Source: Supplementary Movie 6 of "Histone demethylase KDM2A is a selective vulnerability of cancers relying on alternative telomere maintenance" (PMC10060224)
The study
The authors use CRISPR/Cas9 to deplete the histone demethylase KDM2A in human cells that maintain telomeres either by alternative lengthening of telomeres (ALT) or by telomerase, and compare the effects on growth, telomeres and cell division.

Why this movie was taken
It films the telomerase line, IMR90-T (human lung fibroblasts, large T-transformed and immortalized with TERT), transduced with the KDM2A-targeting guide sgK#1. Companion movies show IMR90-T with a control guide, and ALT lines with either guide. Cells express GFP-H2B (green), which labels chromatin; a grey transmitted-light image of the cells appears to be overlaid. Cells were held in G2 with thymidine and then the CDK1 inhibitor Ro-3306, which was washed out before imaging. Single panel; images every 5 min, with sessions of up to 8 h; the length of this clip is not stated. The red clock gives hours:minutes:seconds from the first image. Scale bar 100 µm. The yellow dashed square was added by the authors to mark the mitotic event; the last frame is black apart from this square.

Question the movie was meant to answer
How do KDM2A-targeted IMR90-T cells behave, and what happens to their chromatin, after release from the G2 block?

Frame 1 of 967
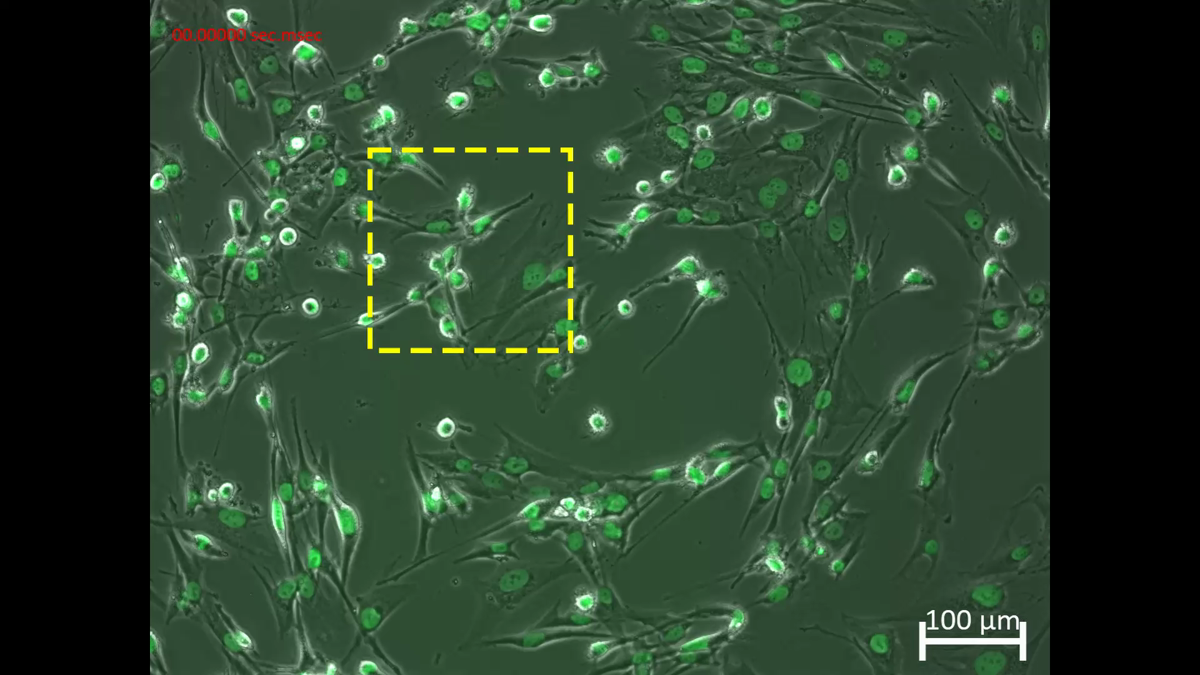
These are human lung fibroblasts that large T has freed from p53 and RB control, with TERT maintaining their telomeres. GFP-H2B sits in their nucleosomes, so its pattern reports how chromatin is packed and shared out. KDM2A normally removes methyl groups from H3K36, mainly mono- and dimethyl; here the guide targets its gene, though the frame cannot show how completely each cell lost the protein. Ro-3306 held cells at the G2/M border by inhibiting CDK1. With the drug washed out, CDK1–cyclin B should be able to drive chromosome condensation, nuclear envelope breakdown and spindle assembly, and its later inactivation should allow anaphase exit and nuclear reassembly. The test is whether telomerase-positive cells complete this sequence without KDM2A.

At time zero, most spread, spindle-shaped cells are still in interphase: their H2B fills smooth oval nuclei, and darker patches in several are probably nucleoli, which disassemble in mitosis. That fits a G2 block, although H2B alone cannot separate G2 from G1. Many other cells are rounded and refractile, some with ragged, blebbed edges. Some may be entering mitosis, but poor attachment or drug-induced death is equally possible, since halo glare hides their chromatin. I see no unambiguous metaphase plate or separating chromatids, including among the cells the authors marked.

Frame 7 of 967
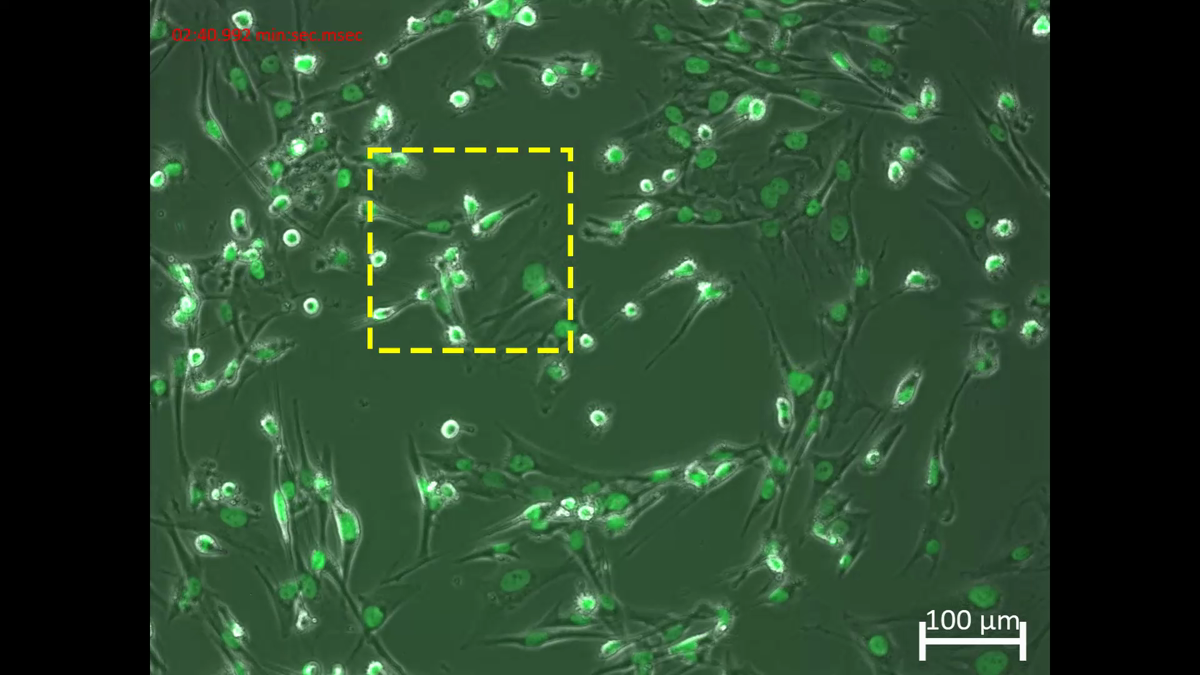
The cells are reshaping their edges and attachments, but none has visibly entered chromosome segregation in the 2 min 41 s on the clock. Several weakly spread cells pull in and become more compact. One at the near edge of the marked group shifts toward its neighbours as its tail shortens, and another at the far end of that group becomes rounder with a ragged, blebbed margin. Changes this fast probably come from actomyosin contraction and loss of adhesion. Rounding can be driven by CDK1 at mitotic entry, but H2B in these cells does not resolve into condensed chromosomes or a plate, so recovery from handling or early death remains possible.

Most spread cells keep smooth, oval, H2B-filled nuclei in place, so they are still in interphase. Their nucleolar gaps look fainter, but nuclei blur together across the field, so a focus shift explains this better than nucleolar disassembly. Any effect of losing KDM2A on division cannot yet be judged.

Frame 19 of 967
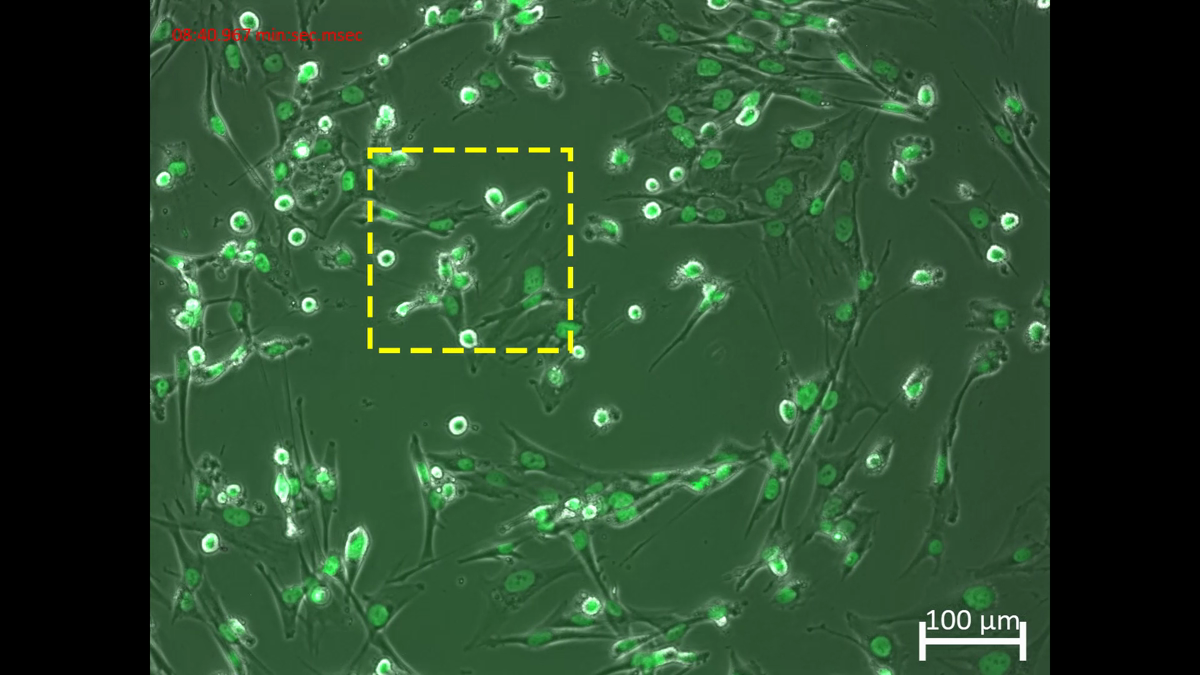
Several cells are now pulling into smooth spheres, as expected if a tense actomyosin cortex is overcoming their adhesions. In the marked group, the cell with the ragged, blebbed margin at the far end has become smooth and refractile, and another has lost its pointed outline and rounded up beside its elongated neighbour. In other cells, Ect2, a CDK1 substrate, activates RhoA to round the mitotic cortex [PMC3763371], and CDK1 also dismantles focal adhesions [PMC9106588], so mitotic rounding soon after Ro-3306 washout is plausible. The loss of blebs makes early death less likely for the first cell, but poor attachment could also round it.

Outside the marked group, a long cell contracts unevenly, leaving a beaded, blebbed tail. This looks more like detachment or stress than orderly mitotic rounding.

Chromatin is probably starting to follow: in the far-end marked cell, and in a rounded cell at the lower left, H2B is already a small, bright mass, about half the area of an interphase nucleus in the latter. That suggests condensation, although H2B shows no clear plate or separating sets yet. Most spread cells remain in interphase, and their nucleolar gaps are distinct again, supporting the earlier focus explanation.

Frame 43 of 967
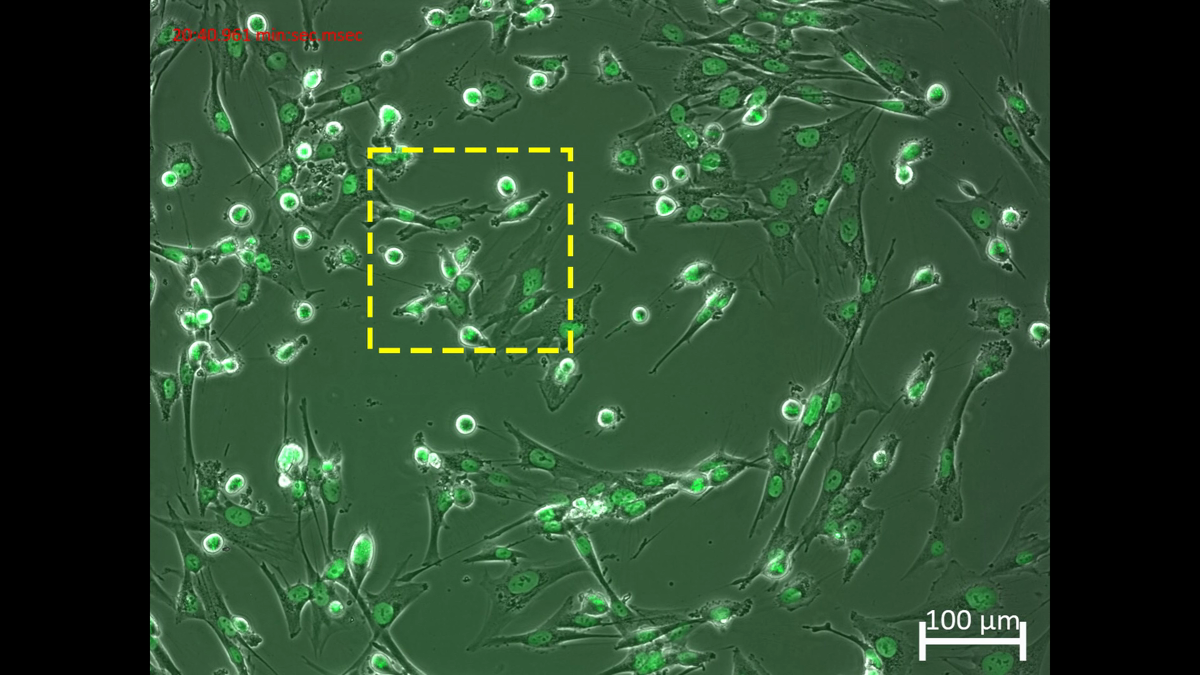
Some released cells have already gathered their chromosomes near the spindle midplane, twenty minutes after the first image, while others are only recovering adhesion. Just outside the marked group, two rounded cells hold H2B in a bar flanked by H2B-poor cytoplasm, one from about 0:11 and the other from about 0:17. These are metaphase plates seen edge-on, so CDK1–cyclin B is evidently active there.

Within the group, the cell at the far end becomes teardrop-shaped, but its H2B is a dense, irregular mass without nucleolar gaps, which supports prometaphase rather than respreading. A narrow cell in the cluster is also concentrating its H2B, and the sphere near the elongated cell holds a compact mass.

Many other cells re-spread, so much of the early rounding and blebbing was probably a passing loss of adhesion after drug washout and handling. The marked cluster loosens, exposing separate oval nuclei, and the elongated cell broadens and extends pointed ends. Integrin adhesions are probably re-forming while actin pushes the edges out. The cell with the beaded tail does the opposite, pulling it in and becoming compact. No chromatids have visibly separated.

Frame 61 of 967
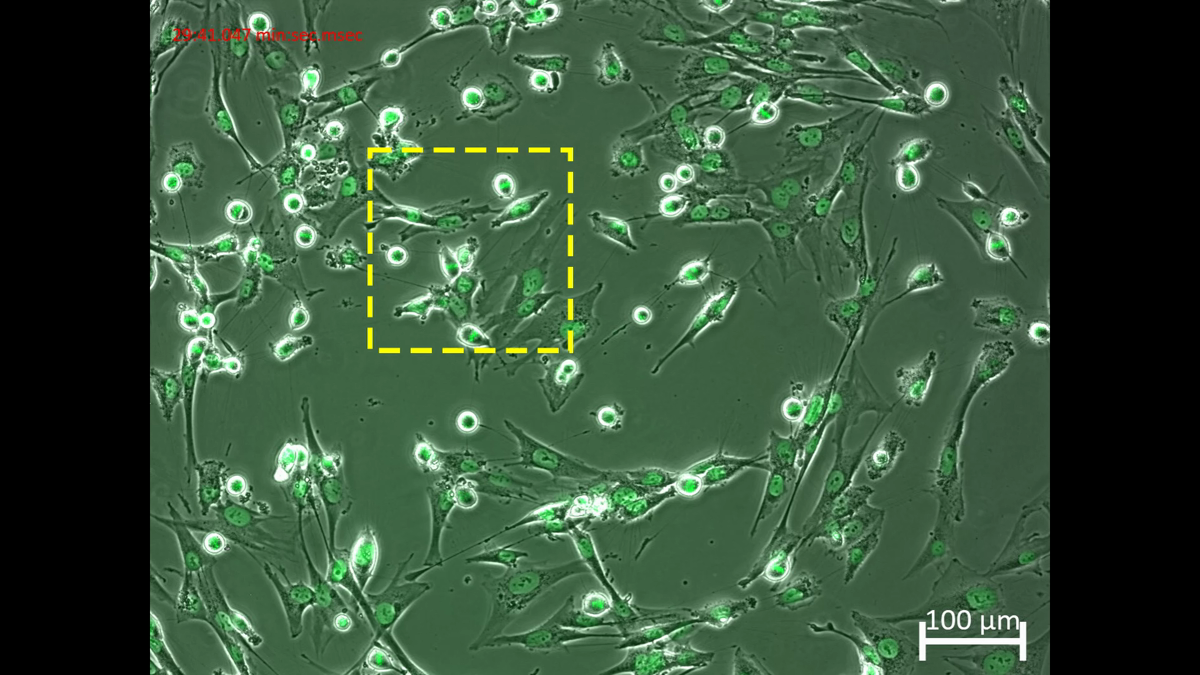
Metaphase plates are now sharp inside as well as outside the marked group, so these guide-treated cells can align their chromosomes. Of three neighbouring spheres beside the group, two keep H2B in a compact bar throughout these nine minutes, and the third holds a rounder compact mass, as a tilted or still-forming plate would. Within the group, the teardrop cell at the far end and the narrow cell in the cluster each draw their H2B into a bar by about 0:26, and the sphere near the elongated cell shows a broader band. In the narrow cell the plate forms before the body has rounded, so chromosome alignment does not wait for full rounding there.

Every plate stays single. CDK1 is therefore probably active, and the spindle checkpoint may still be restraining APC/C-Cdc20, but this is too short to call a delay.

Elsewhere, a spread cell in the lower chain rounds into a refractile sphere, possibly entering mitosis, while a bright, lobed cell clump loses its long thin process by retraction or detachment. A small sphere below the three becomes teardrop-shaped, perhaps re-attaching. With no chromatids separated yet, the effect of KDM2A loss on segregation is untested.

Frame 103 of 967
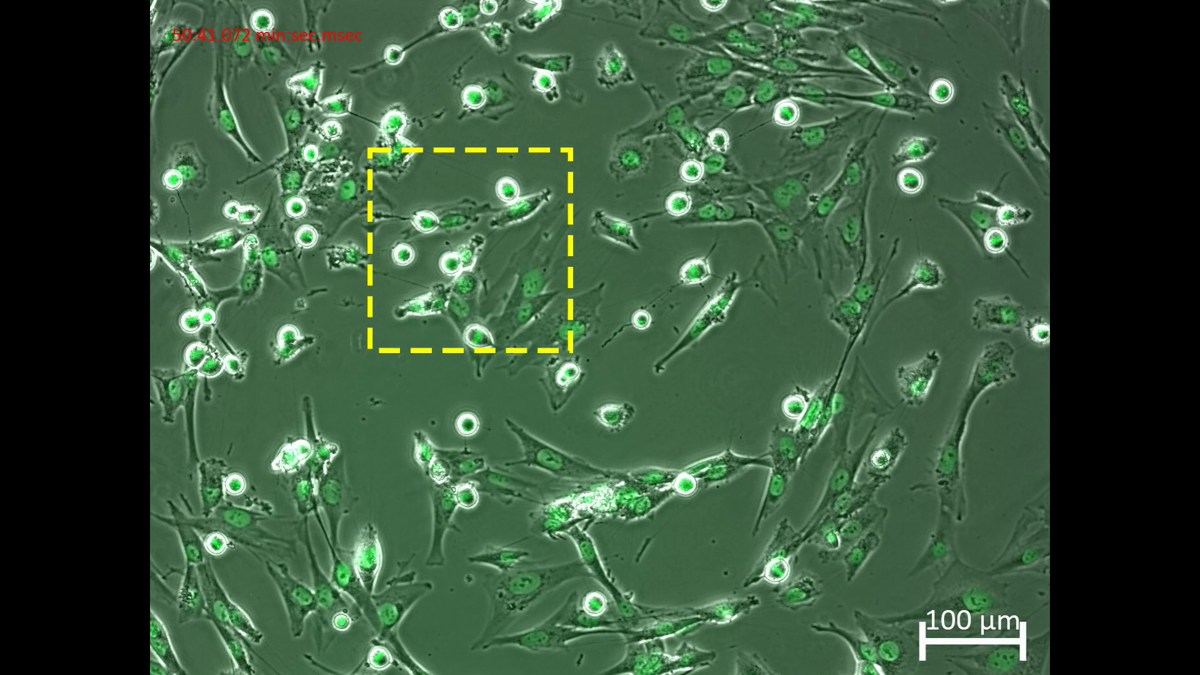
The cells are now completing mitosis as well as entering it. Of the three spheres beside the marked group, one that had held a plate since about 0:11 shows H2B in two touching, smaller spheres by 0:38, and by 0:50 the pair is growing irregular, probably re-spreading. The sequence of plate, paired H2B and pinching identifies anaphase and cytokinesis: APC/C-Cdc20 would have freed separase and lowered CDK1 activity, letting RhoA drive the contractile ring. Halo hides any bridge or lagging chromosome. Its two neighbours stay round and undivided, one with a clear plate; that is still compatible with ordinary metaphase timing.

Within the marked group, an elongated cell draws its body into a bright sphere while keeping thin retraction fibres, and its H2B becomes compact, so it is probably entering mitosis. The narrow plate-bearing cell finishes rounding with its plate intact. By 0:50 its H2B looks like a broad ring rather than a bar, as expected if the spindle tips and the plate is seen face-on. The far-end cell and the sphere near the elongated cell also keep single plates.

The small teardrop cell has rounded again against its ragged neighbour, which weakens my re-attachment reading.

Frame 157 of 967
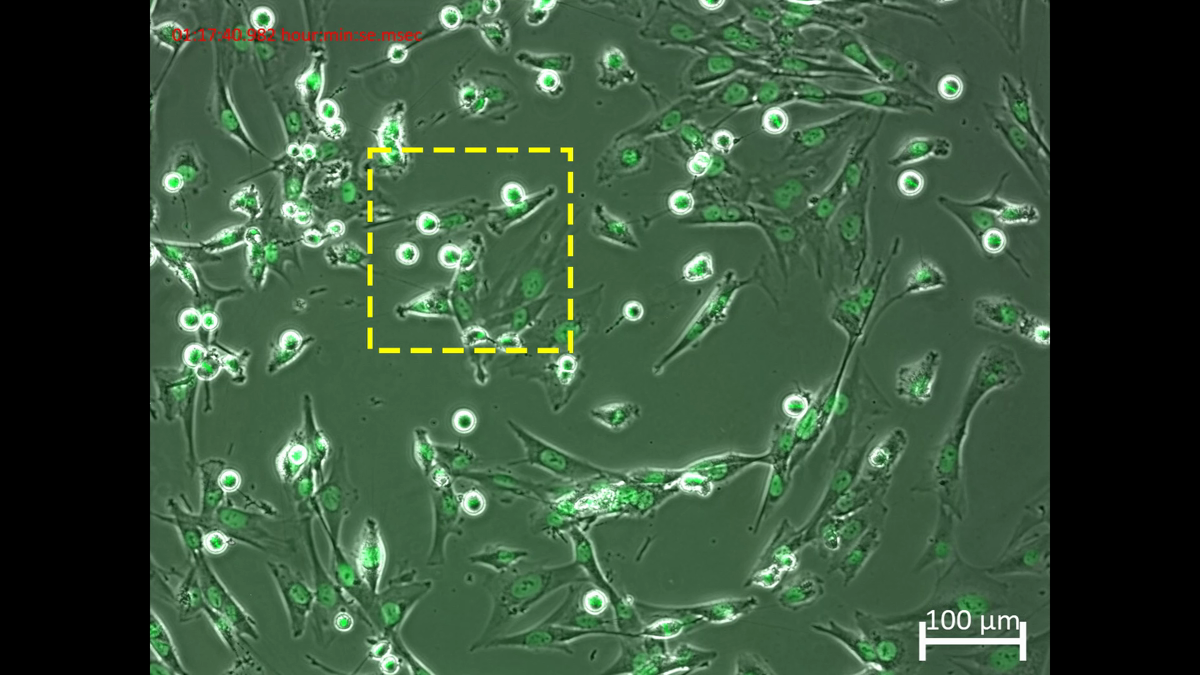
The released cells are now finishing mitosis in a wave, including within the marked group. At its far end, the cell with the plate splits its H2B into two parallel sets at about 1:00, is pinched into two touching spheres by 1:03, and separates by 1:08. The two sets carry similar H2B signal, the fainter about 0.9 of the brighter, so no gross unequal sharing shows, although this cannot count chromosomes. By 1:17 both products have rough, flattening margins and a thin strand between them, probably a midbody bridge or retraction fibre.

Outside, the two remaining spheres beside the group both divide between about 1:03 and 1:08, so their spindle checkpoint was evidently satisfied and APC/C-Cdc20 activated. One had held a clear plate since about 0:17, so roughly 45 minutes of metaphase was not a permanent arrest. Several other spheres also divide, as expected after shared CDK1 release.

Other marked spheres remain undivided. In the clustered one, H2B turns from a ring back to a bar at about 1:08, so its plate is probably re-tilting without anaphase. Telomerase-positive cells receiving the KDM2A guide can therefore complete anaphase and cytokinesis, although KDM2A loss in these particular cells is unconfirmed.

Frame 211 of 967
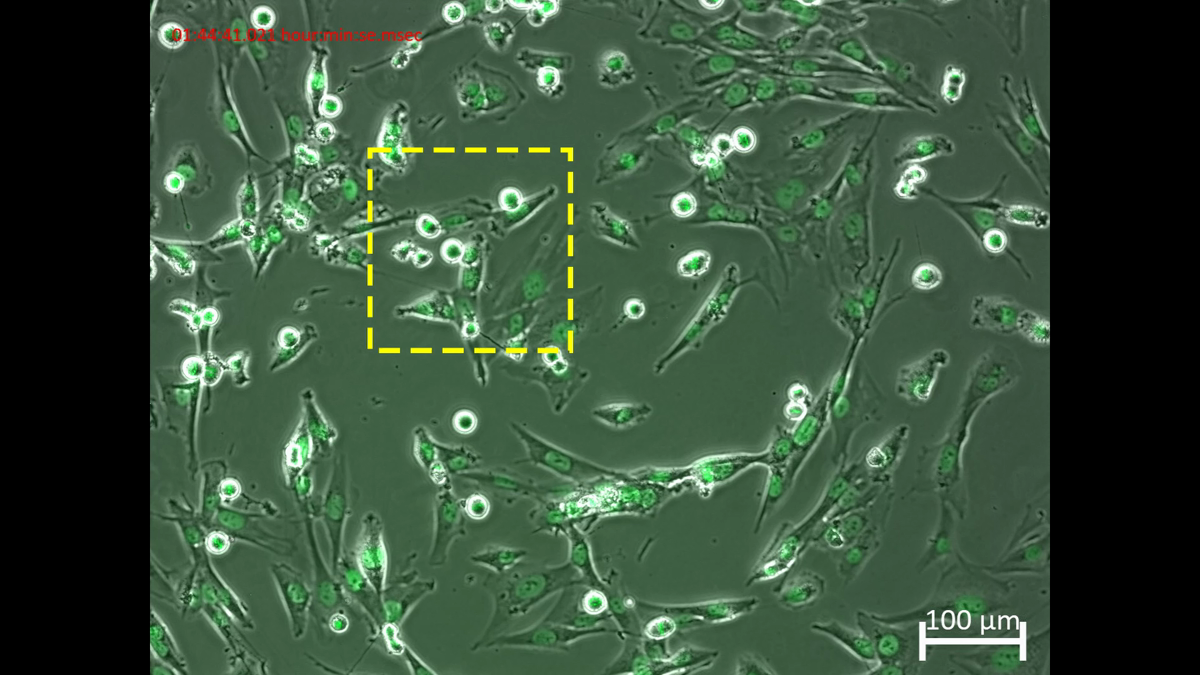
The release wave continues: more rounded cells clear the spindle checkpoint and divide, while earlier daughters re-attach. In the marked group, the free-standing sphere still has one compact H2B mass at 1:29, carries two separated sets at 1:32, and is two cells by 1:35. By 1:44 both products are blebbed, which here probably reflects cortical relaxation as CDK1 activity falls rather than death. Three other marked spheres remain undivided. The clustered one still alternates between a bar and a ring of condensed H2B, about 80 minutes after its plate first formed, so its metaphase now looks prolonged rather than late to start.

The earlier marked sister pair moves farther apart, but a thin strand still joins them. This favours a midbody bridge awaiting abscission, although a retraction fibre is possible. I see no clear H2B along it, so it is not evidence of a chromatin bridge.

Outside the group, a rounded cell in the left-hand column keeps an edge-on plate until 1:41, and its H2B begins to widen into anaphase at 1:44. At least two other spheres split, and several older pairs re-spread, while one irregular cell rounds up, so entry is not fully synchronous.

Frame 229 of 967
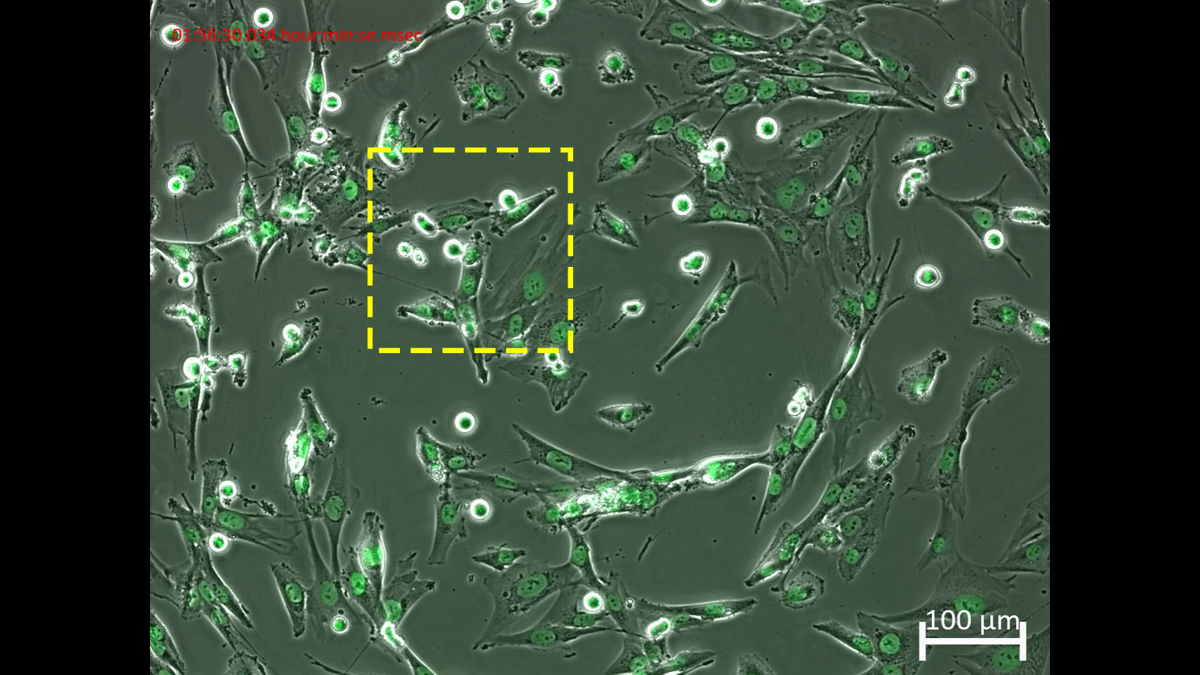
The released cells are mostly in mitotic exit now: daughters are rebuilding adhesions as CDK1 activity presumably stays low, while a few cells still wait to divide. Above the long chain, a pair that was barely pinched at 1:45 separates into two distinct cells joined by a narrow neck. By 1:56 one daughter is angular and re-spreading, consistent with ring closure followed by a midbody stage. In the left-hand column, the plate seen in the last interval resolves into two H2B sets of similar signal by 1:47, completing its anaphase.

In the marked group, the older sisters flatten and their strand is no longer distinct. Abscission could explain this, but the last image is in sharper focus, so it is unproven. The newer sisters become rounder and smoother and stay in contact. One of the three undivided marked spheres turns oval, but its H2B is still a single bar across the long axis. It is therefore lengthening in metaphase, before anaphase, perhaps because its cortex is uneven or its neighbour confines it. The other two stay round with condensed H2B, the clustered one in a ring, so both are still in mitosis.

